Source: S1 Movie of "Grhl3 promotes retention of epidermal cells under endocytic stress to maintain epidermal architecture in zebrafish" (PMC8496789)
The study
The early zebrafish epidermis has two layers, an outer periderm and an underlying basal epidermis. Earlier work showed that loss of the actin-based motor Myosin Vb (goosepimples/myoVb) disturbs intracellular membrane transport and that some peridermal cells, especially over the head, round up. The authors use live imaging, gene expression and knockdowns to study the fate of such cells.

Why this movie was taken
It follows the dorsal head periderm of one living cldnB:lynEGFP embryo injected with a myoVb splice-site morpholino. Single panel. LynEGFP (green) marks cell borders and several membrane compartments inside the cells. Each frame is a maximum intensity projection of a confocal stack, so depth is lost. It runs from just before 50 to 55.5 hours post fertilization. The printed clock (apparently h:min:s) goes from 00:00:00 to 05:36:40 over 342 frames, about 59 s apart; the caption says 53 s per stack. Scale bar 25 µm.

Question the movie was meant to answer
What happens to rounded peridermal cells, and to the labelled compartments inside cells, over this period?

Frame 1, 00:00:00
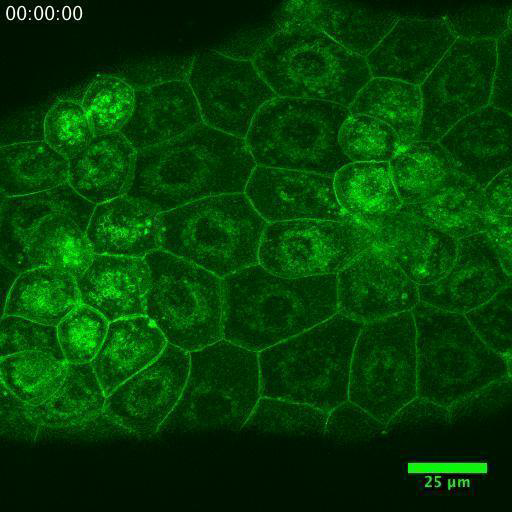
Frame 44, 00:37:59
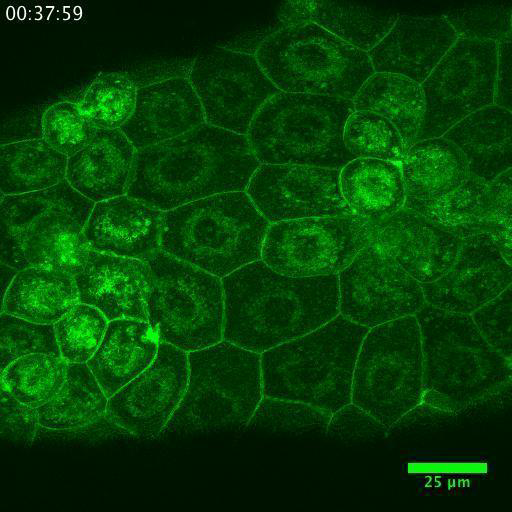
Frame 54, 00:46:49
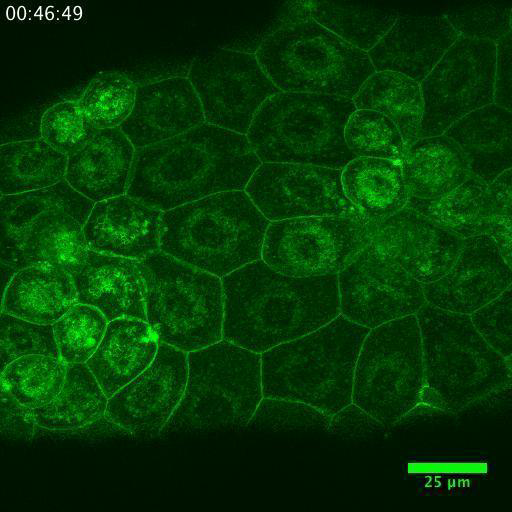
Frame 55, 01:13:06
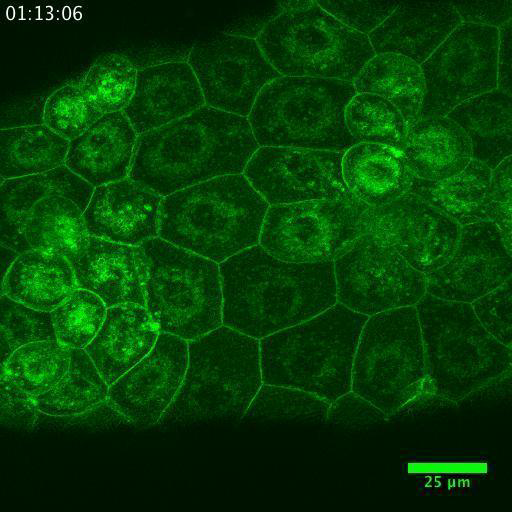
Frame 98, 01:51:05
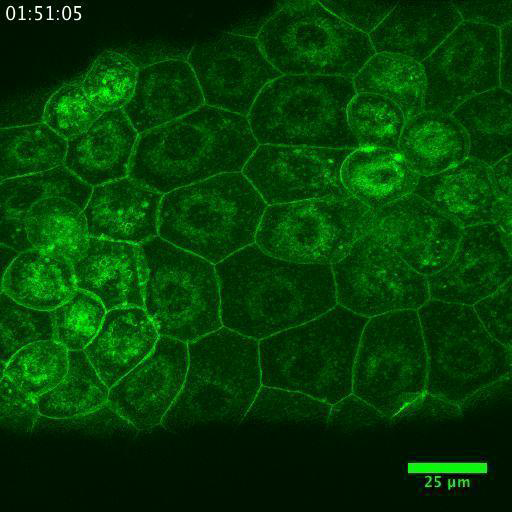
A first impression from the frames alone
The cell that is lost shows a compact lynEGFP focus during earlier episodes, long before it blebs. Seen: this cell holds a hazy, star-like bright focus in the first hour or so. It then looks like a more even outlined disc for about two hours. A sharp focus is present again around 04:09–04:28, loosens by about 04:44, and an intense focus forms at about the same place during break-up at 05:16. The other near-side rounded cells keep rings or broad packed masses and show no comparable focus. Inference: the focus could mark brief narrowing of the cell's base or apex by its neighbours, that is, abortive extrusion attempts before the successful one. It could also be a membrane cluster in a cell that sits higher than the rest, and the onset of the second episode falls near an unrecorded pause. If real, it is an early sign that separates the lost cell from retained ones, which the notes treat as sudden.

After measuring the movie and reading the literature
Bright spot does not single out doomed cell
A fish skin cell that later breaks up does show a bright clump of internal membrane at times, but two or three of eight retained rounded cells reach the same clumping, and the clump's sharp return falls in an unrecorded pause.

The tests that would show squeezing or prediction cannot be run: the movie is a projection without depth, no contractile reporter is present, and only one lost cell was measured.

Without Myosin Vb, zebrafish surface skin cells fill with internal membrane and some round up; most stay. One rounded cell in the near-side cluster blebs from about frame 308 and breaks up. The first reader saw a bright focus in it hours earlier and suggested failed extrusion attempts that mark the doomed cell.

The changes are real. Its membrane mass is compact early, more even around frames 80-130, sharp at 243-275 and loose again before blebbing.

It does not mark this cell alone. Two of eight retained rounded cells reach the same or higher sustained contrast, three of eight when cell centres are jittered, and their peaks lie inside the cells. Four of eight spend more frames above a contrast of 1.5. Against this reading, the other four essentially never get there, and in frames 243-264 the lost cell is the brightest and most contrasted of the nine.

The return of the focus was not watched. All nine cells dim over frames 231-242, one frame is duplicated, about 12 minutes are missing and the field comes back displaced. The focus is already complete in the first new frame. Its jump is nonetheless the largest of nine, and its core is 13% above the earlier undimmed level while the others changed by -6 to +4%. So the gap hides the onset without explaining it away. The summed signal in the cell is the same on both sides (180, 182), as expected if the same membrane is packed or viewed differently. Tilt fits the uneven displacement but is inferred.

Nothing seen supports squeezing. The visible outline does not clearly narrow at focus times and the focus sits at different places (hand-read). The base is hidden, so narrowing there is untested. The mass at break-up belongs to a fragmenting cell.

In S4 the one extruding cell's region is bright beforehand, and the extruding cell in Fig 1K looks bright and compact too. These lean towards the reader, but retained cells in S4 also become saturated, and neither case was measured for a focus.

The source paper does not report the focus; S3 Fig E shows that caspase-positive cells in morphants can extrude or fragment. The nearest opened paper, PMC4169241, already describes the membrane accumulation. What is left is a description of one cell. The claim that the focus separates lost from retained cells is not supported.

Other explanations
(a) Abortive extrusion attempts: about 5%. For: the disc overhangs neighbour junctions, so its attached face is smaller than its outline. Against: no outline narrowing at focus times, no junctional rosette timed to the foci, focus position varies. Needed test, base area in z and a myosin reporter: cannot be run on a projection.
(b) Purely focus or remounting artefact: about 10%. For: onset inside the gap. Against: eight other cells did not brighten comparably beyond their undimmed level, and the fading is gradual in recorded frames.
(c) Real cell-specific compaction as an early stress or death sign: about 7%. For: highest of nine in frames 243-264, about 40-60 min before blebbing at frame 308; two other extruding myoVb cells also look bright and compact beforehand (Fig 1K; S4). Against: it relaxes to 1.39 before blebbing; 2-3 of 8 retained cells match; one lost cell measured.
(d) The break-up focus (frames 314-342) belongs to a collapsing, fragmenting cell and is separate from the early ones: blebbing seen; death by apoptosis is inference. S3 Fig E shows caspase-3-positive cells in myoVb morphants, including a fragmented delaminating one.

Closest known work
Nearest opened: PMC4169241 (passages): lynEGFP-labelled endosomes and lysosomes accumulate around the nucleus in MyoVb-deficient periderm, with endocytic spurts from basolateral membrane from 33 hpf. Same masses and line; not tied to cell loss.
PMC8496789 (source, passages and figures): vesicles persist, most rounded cells are retained, extruding cells become more circular; no focus as predictor.
PMC6224566 (opened, passages): zebrafish EVL vSrc cells with dominant-negative Anillin round up, become taller and reintegrate (failed extrusion). Same idea of an abortive attempt; different cause and reporter.
PMC10171865 and PMC8460252 (abstracts only): ratcheted constriction in mouse ingression; incomplete delamination in zebrafish EVL.
LEFT AS NEW: only the description that the mass in one cell changes compactness over hours; no demonstrated link to fate.

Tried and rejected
Missing tests first: depth of the focus, base area and neighbour myosin cannot be tested in projections; prediction of loss cannot be tested with one measured lost cell. Saturation in S1 as cause: rejected (at most about 0.0002 of pixels). Global brightness recovery alone: rejected. Cell borders causing the retained peaks: rejected by pictures. Strict uniqueness to the lost cell: rejected, 2-3 of 8 retained match. Larger variation in retained cells: only N exceeds the lost cell in range and in cv. Outline narrowing: not found, method detects only large changes. Earlier label 'artefact' dropped: the gap hides the onset but does not explain the cell-specific rise. Positive control: the contrast measure detects the evident focus in frames 243-264, but rises only from 1.32 to 1.39 at break-up, so it is weak for a fragmenting cell.

